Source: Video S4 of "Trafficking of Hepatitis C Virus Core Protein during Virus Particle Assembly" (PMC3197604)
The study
The authors put a small tetracysteine tag on the hepatitis C virus (HCV) core protein so that it can be labelled with a biarsenical dye and filmed in live, virus-producing Huh-7.5 human hepatoma cells. They ask how core moves in relation to lipid droplets and virus assembly.

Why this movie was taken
It shows a mutant virus, D88, with a large in-frame deletion in the E1-E2-p7 genes that blocks virus assembly at an early stage. Live Huh-7.5-derived cells expressing fluorescently tagged ADRP, a lipid droplet marker (red according to the caption), were electroporated with the D88 mutant RNA and labelled with FlAsH to show core (green according to the caption). The colour assignment comes from the caption only; the frames carry no channel labels. Single panel, spinning-disc confocal. The caption gives one frame every 15 s; the printed clock runs from 0 to about 63 s in the frames seen. Scale bar 4.4 µm.

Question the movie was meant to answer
Where is core relative to the lipid droplet marker when assembly is blocked, and do core structures move or stay in place?

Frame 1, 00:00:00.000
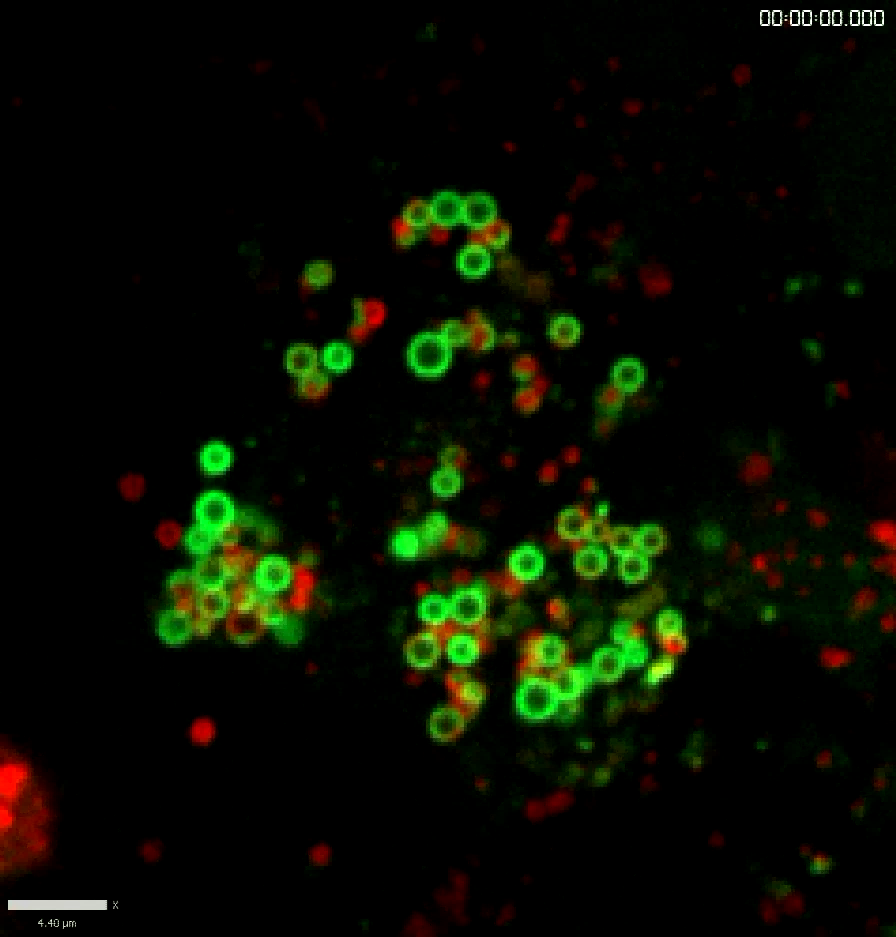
Hepatitis C virus core protein coats the lipid droplets of this hepatoma cell, the stage at which the D88 block should hold it. A droplet is a neutral-lipid store wrapped in a phospholipid monolayer, on which ADRP normally sits. From other work, core is cleaved from the viral polyprotein at the ER, and its amphipathic D2 domain inserts into that monolayer. In a productive infection, core is then unloaded toward ER-associated sites, where it meets RNA and the E1-E2 envelope proteins; p7, probably with E1-E2, helps that unloading (PMC3642076). D88 lacks much of E1-E2-p7, so loading can proceed but export should fail. Rings alone do not prove this, because tagged core also rings larger droplets in assembly-competent infections (PMC3252379).

FlAsH-labelled core forms closed rings, mostly 1-2 µm across, around unlabelled interiors, as expected for a protein confined to the droplet surface. The droplets sit in clusters, and they differ in coat: some rings are almost purely core, others carry both proteins, and many smaller, scattered droplets show ADRP alone. ADRP is often weak where core is strong. That fits core displacing ADRP, as reported for the JFH1 strain, though one frame cannot show displacement.

Many faint core spots lie away from large droplets, and a diffuse FlAsH haze with a fairly sharp edge fills one flank. These could be small droplets, core on ER, or dye background in a neighbouring cell.

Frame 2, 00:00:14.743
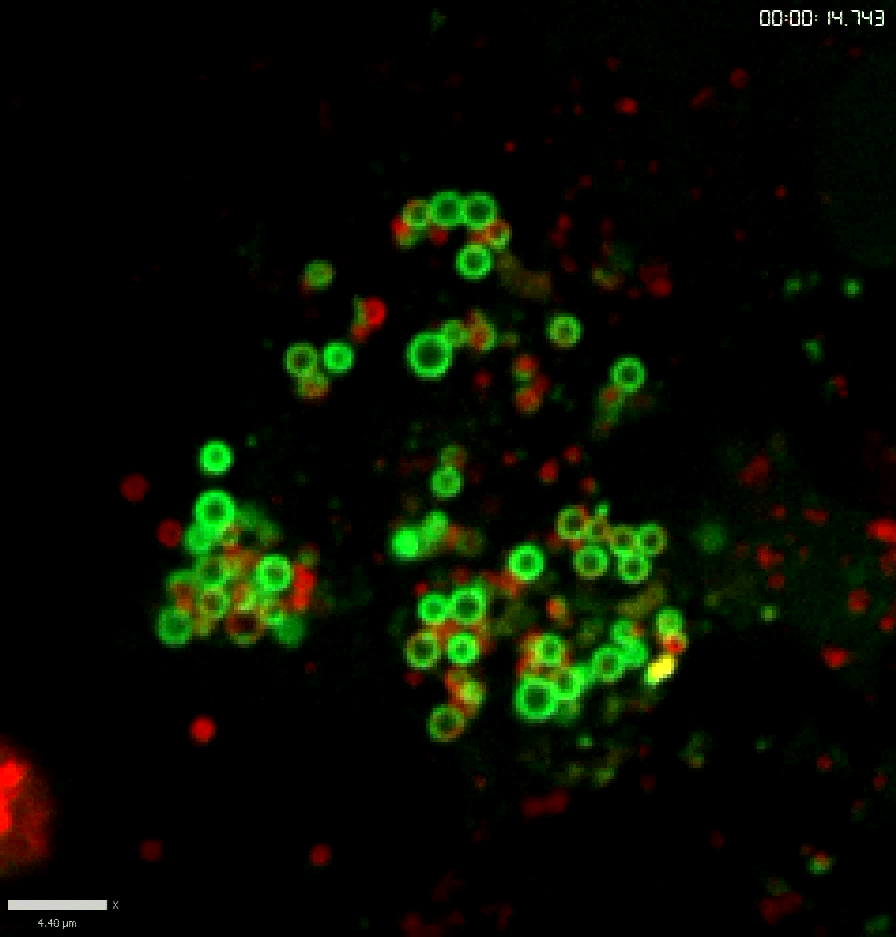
The core-coated droplets stay anchored while several ADRP-only droplets shift around them. Over 15 s the large core rings, alone or clustered, hold their positions, spacing and coat to well under 0.1 µm, and no core strand or spot is seen leaving them. A free 1-2 µm droplet in cytoplasm would probably jitter more than this, so these are likely tethered to ER, to the cytoskeleton or to one another. Most faint core spots away from the rings also barely move. An exception is a diffuse core patch beyond the upper droplets, which shifts by about 0.3 µm toward a neighbouring spot.

Some small ADRP-only droplets toward the cell's periphery are rearranged, displaced, stretched or lost from the optical plane. The core coat may restrain droplets, since in other hepatoma cells core's lipid-binding domain slows them (PMC3815211), but smaller size and less crowding could equally explain the difference.

One compact body at the edge of the lower cluster almost doubles its ADRP signal while its core signal rises only slightly. The spot beyond the upper droplets also brightens in both signals. Most ADRP elsewhere fades by about a tenth, so these are local changes. A droplet or aggregate moving into focus is as likely as new recruitment.

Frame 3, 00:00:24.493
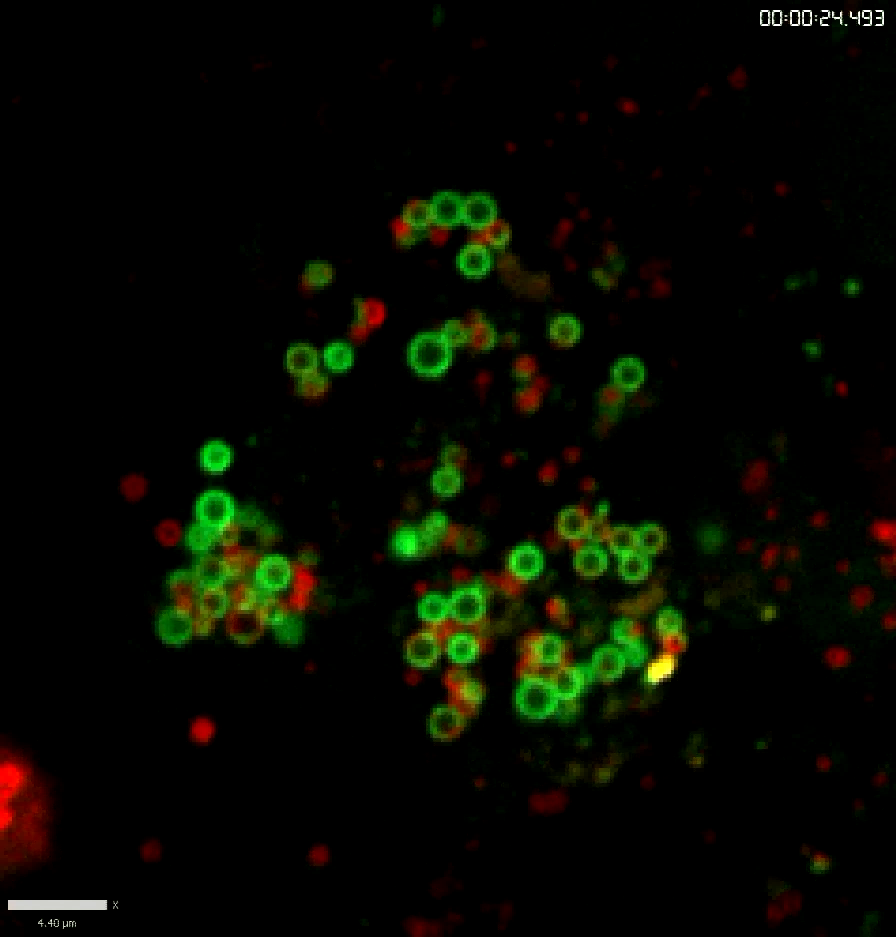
Core remains fixed on its droplets, with no sign of export over these 10 s. The large core rings keep their positions, diameters and neighbours, both in the clusters and alone, and the faint core spots beyond them stay nearly in place, with no core body travelling between droplets. Core signal drops by about a quarter on the rings and by more in the diffuse haze, having hardly changed over the previous 15 s, while ADRP falls by only about a tenth. So widespread a drop without movement is unlikely to be core leaving the monolayer. FlAsH bleaching probably contributes, but so abrupt a step suggests a change in illumination, focus or display as well.

Small ADRP-only droplets on one flank still shift by a few tenths of a micrometre and change outline, without sustained directed runs. Cytoplasmic motion therefore continues there, so the stillness of the core-coated droplets probably reflects local tethering rather than an immobile cell.

The compact ADRP- and core-positive body beside the lower cluster stays bright in the same place, which makes a droplet merely passing through focus less likely. It may be a docked droplet or a dense aggregate; its lack of a resolved ring leaves this open.

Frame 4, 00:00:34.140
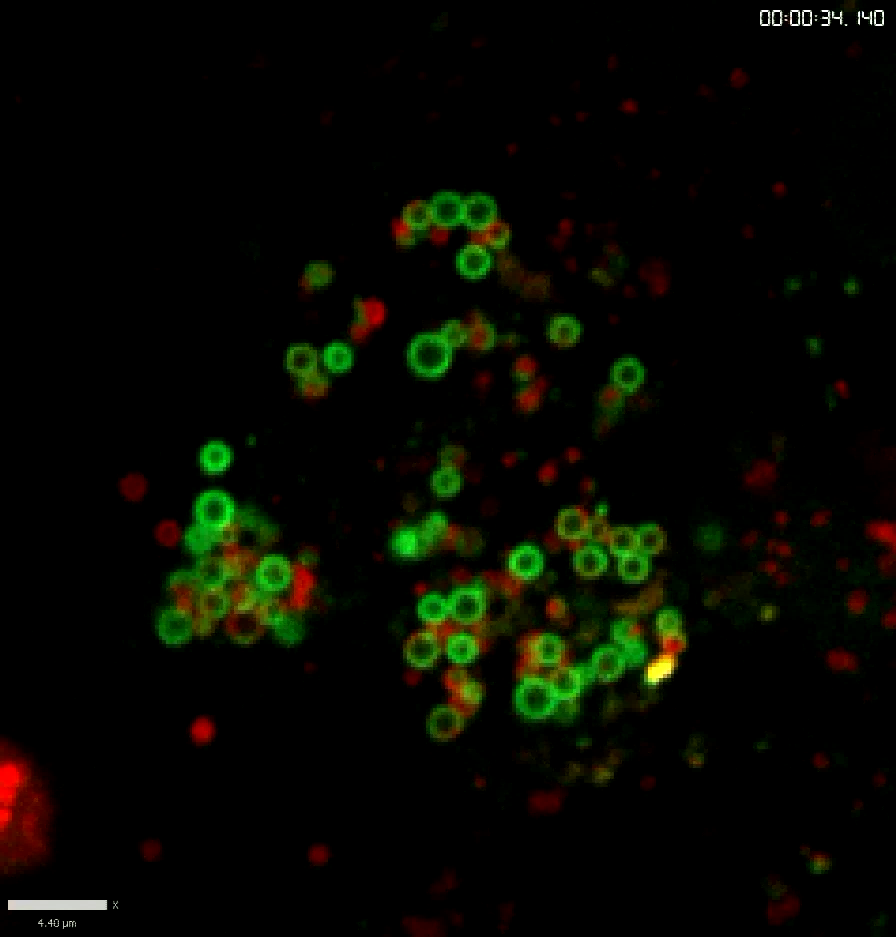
Core stays on its droplets for a further 10 s. The large rings keep their places, diameters and neighbours, the mix of core and ADRP on each coat looks the same, and no core strand or spot leaves them. This is what a block before export predicts, but a steady ring shows only that the coat as a whole persists. Single core molecules could still exchange unseen.

Motion depends on both region and droplet type. Small ADRP-only droplets on one flank of the cell shift by a few tenths of a micrometre or regroup, yet ADRP-only droplets wedged among the core rings, and several isolated ones on the opposite side, barely move. A core coat is therefore not needed for stillness; local tethering, crowding or cytoskeletal activity must also matter. Even so, the small core-positive spots lying among the moving droplets on that flank stay within about 0.2 µm, so my suggestion that core helps restrain what it coats is not ruled out. In other hepatoma cells, core's lipid-binding domain slows droplets, and clustered core-coated droplets near the nucleus nearly stop (PMC3815211).

The compact double-positive body also stays put, probably docked or aggregated.

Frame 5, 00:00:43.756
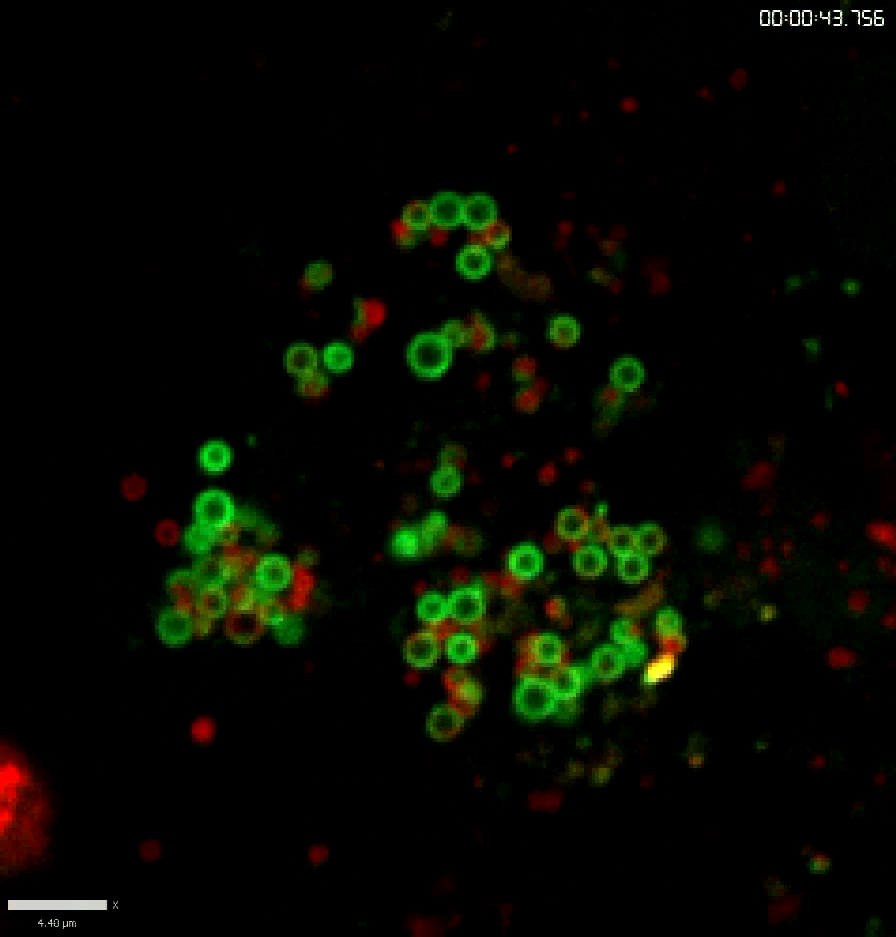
Established core spots show no transport over this interval either. Those on the mobile flank stay within about 0.2 µm, and the large rings keep their positions, coats and neighbours. One dim core spot does appear, about 1 µm outside the left cluster and without ADRP. It brightens where only a trace was visible before, and no spot disappears nearby, so arrival from above or below the focal plane is more likely than a run along it; a short trip between frames cannot be excluded.

In assembly-competent HCV, some core is reported in motile puncta that travel along microtubules at about 0.13 µm/s, in runs of about 2.5 µm (PMC3252379). A sustained run would thus cover only about 1.3 µm in 10 s, and pauses would shorten it. None of the established spots moves that far, which fits a block before core enters such carriers. Most core puncta are static even in productive cells, however, so this is weak evidence.

Small ADRP-only droplets on the mobile flank are still regrouping: one has left its group or the focal plane, and a larger ADRP body nearby has elongated. Next to the static left-hand cluster, one ADRP-only droplet is now clearest as a hollow ring, probably after a slight shift in focus, consistent with ADRP lying on its surface.

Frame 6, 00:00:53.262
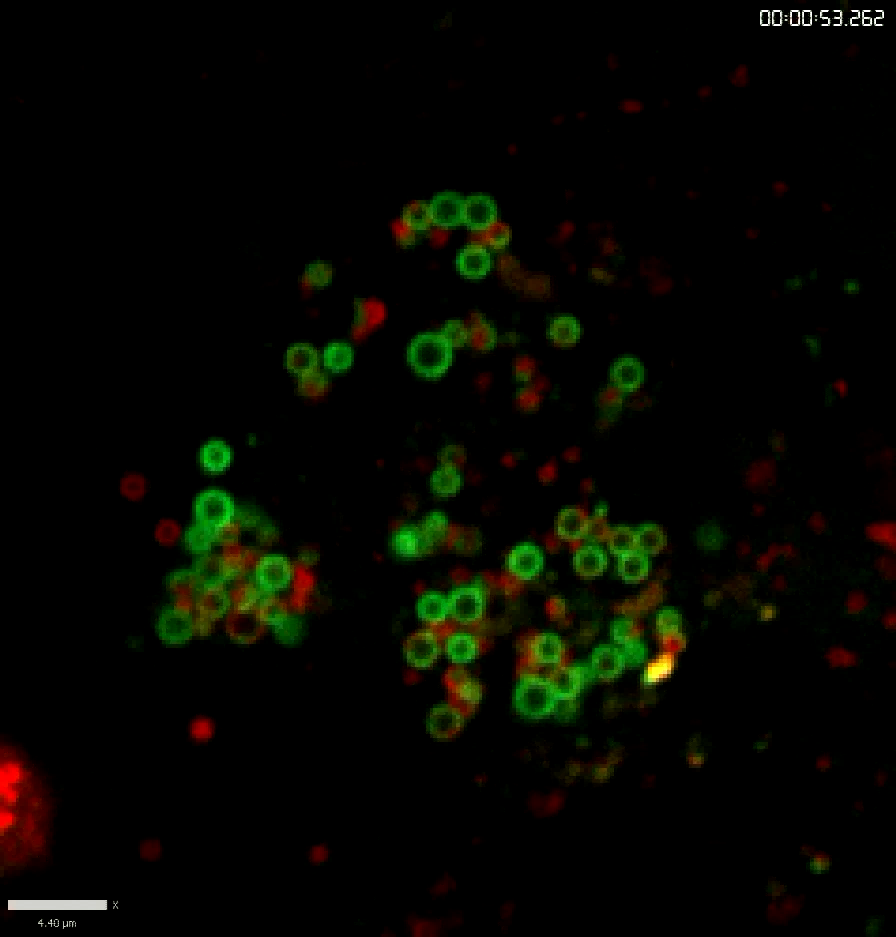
Core remains on its droplets, and the droplets keep their identity even where they touch. Adjoining core rings in the upper row and both large clusters hold their separate outlines and diameters, with no merging and no partner growing as its neighbour shrinks. The clusters therefore look like docked droplets, each keeping its own monolayer, rather than droplets in the act of fusing. Surface proteins and phospholipids probably help prevent coalescence, although a minute is too short to rule out slow lipid transfer.

No core spot makes a run: the faint ones on the mobile flank stay within a few tenths of a micrometre. The newly visible spot outside the left cluster brightens a little in the same place, so it is parked rather than passing. Core rings dim by about a fifth without moving, after no loss in the previous interval. Bleaching alone should be steadier, so focus, illumination or display probably contributes.

ADRP-only droplets on that flank keep rearranging, several now lying in a short, irregular chain. They may be meeting along ER or cytoskeleton, but neither is labelled. Another isolated ADRP droplet beside the left cluster now shows a hollow centre, again fitting a surface coat seen after a small focal change.

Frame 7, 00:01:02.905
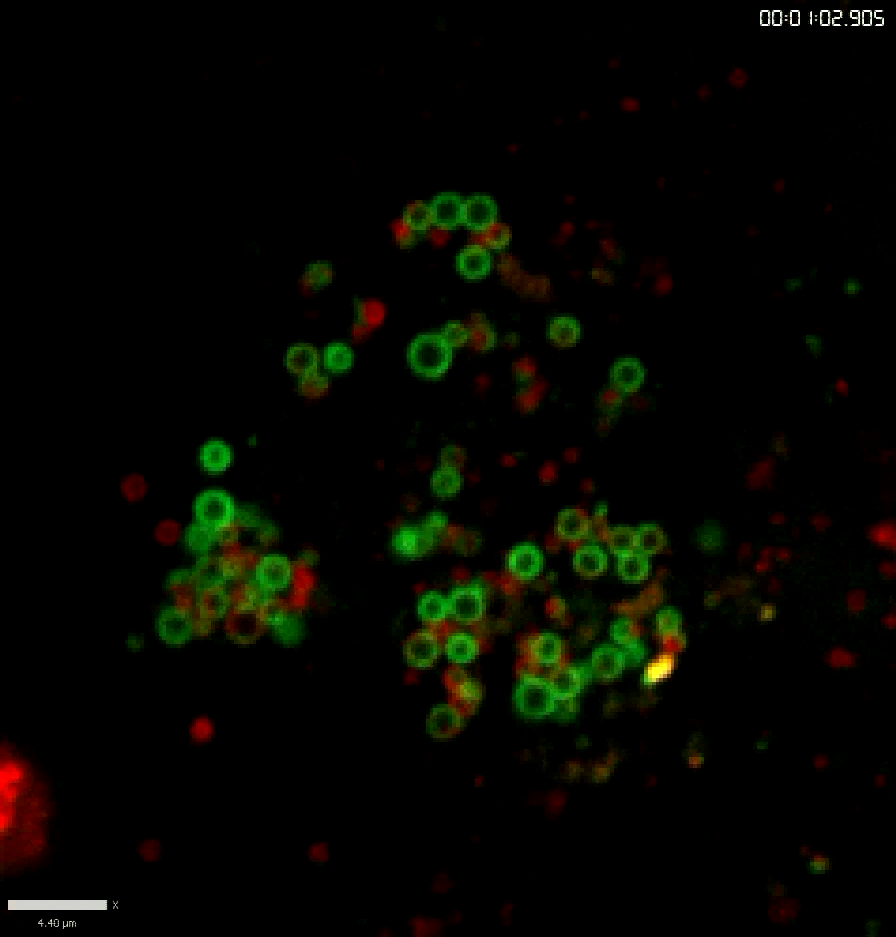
Core ends the minute where it began, on the surface of stationary droplets. Over these 10 s every large core ring again keeps its position, diameter and neighbours. The faint core spots that remain visible on the mobile flank stay within about 0.2 µm, so still no core body has made a sustained run. The spot outside the left cluster doubles in core signal without moving, while the rings dim slightly; more core coming into the focal plane explains this more simply than transport.

ADRP-only droplets on that flank keep shuffling, but the short chain largely persists: two members still touch, and the third has only partly separated. That neither confirms nor excludes my idea of droplets meeting along ER or cytoskeleton. Nearer the cell centre, two ADRP bodies now look joined, which could be contact or overlap rather than fusion.

Together, the frames fit core that loads onto droplets but, without intact E1-E2-p7, is not passed into motile carriers. A different assembly-blocked mutant, lacking NS2, also has almost no puncta that travel more than 1 µm (PMC3252379). These frames cannot show which missing protein matters, or whether core molecules exchange within a steady coat. That would need photobleaching and an assembly-competent virus filmed the same way.

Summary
HCV core coats cytoplasmic lipid droplets before assembly. Other work suggests that its D2 domain holds it in the droplet monolayer, and that p7, probably with E1-E2, helps unload it for assembly (PMC3642076). D88 is blocked early in that process.

At 0 s, core forms closed rings on many droplets. Some also carry ADRP, and many smaller droplets show ADRP alone. Through 63 s, the large rings keep their positions to about 0.1 µm, and their diameters, coats and neighbours do not change. Touching core-coated droplets stay separate, with no visible fusion. Core signal falls by over 40% in uneven steps (steepest at 15-24 s and 44-53 s) and ADRP by nearly 40% more steadily. Bleaching probably explains the ADRP loss; changes in focus, illumination or display probably add to the core loss.

Small ADRP-only droplets on one flank keep regrouping, including a short chain at 53 s that largely persists at 63 s. A diffuse FlAsH haze with a fairly sharp edge fills that flank, which could be a neighbouring cell or ER-rich cytoplasm. A compact body beside the lower cluster brightens in both signals by 15 s and stays. A dim core spot becomes visible about 1 µm outside the left cluster at 44 s and brightens in place to 63 s.

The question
The movie answers the question partly. It is clear on location: much of the core lies on droplet surfaces, seen as rings in every frame, often where ADRP is weak. Core therefore does not simply overlap ADRP; the two coats vary between droplets. Large core structures stay in place, as comparing 0, 34 and 63 s shows.

Movement of small core bodies is less settled. I saw no sustained run; a diffuse patch beyond the upper droplets shifts by under 1 µm between 0 and 24 s, and the spot new at 44 s probably came into focus. Core puncta in productive cells run at about 0.13 µm/s, and fewer than a fifth move more than 1 µm (PMC3252379). In the authors' core-on-microtubules movie (Video S2), roughly a tenth or fewer of the core spots lack a match within 1 µm after a minute. One minute in one cell therefore cannot attribute the stillness to D88. An assembly-competent virus filmed at the same rate, over longer times and many cells, would be needed.

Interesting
1. Neighbouring droplets keep different coats: an ADRP-rich ring sits among core-rich rings in the left cluster throughout, and the ADRP-to-core ratio of most rings barely changes. Docked droplets may exchange little surface protein, or core may load only some of them. The difference is clear, its cause unknown. Photobleaching single rings and staining endogenous ADRP would test this.

2. A few core-positive bodies gain ADRP-channel signal outright while ADRP elsewhere fades. The compact body doubles by 24-34 s, and a small core spot below the lower cluster doubles gradually from 0 to 63 s. Fading of FlAsH cannot raise the ADRP channel, and core-only rings and several peripheral core spots show no comparable gain, so this is specific to certain bodies. ADRP recruitment, a light-induced product, autofluorescent lysosomes or a focal shift could each explain it. Confidence is high in the signal change, low in its biology. Single-label controls, varied light dose and a lysosome marker would help.

3. ADRP-only droplets move on one flank but not among the core rings, and small core-positive spots on the same flank stay still. Core's lipid-binding domain slows droplets in other work (PMC3815211), but ER tethering, crowding or a different cell could also explain this. Confidence is moderate for the difference and low for the cause. Labelling ER, microtubules and plasma membrane, then depolymerising microtubules, would separate these.

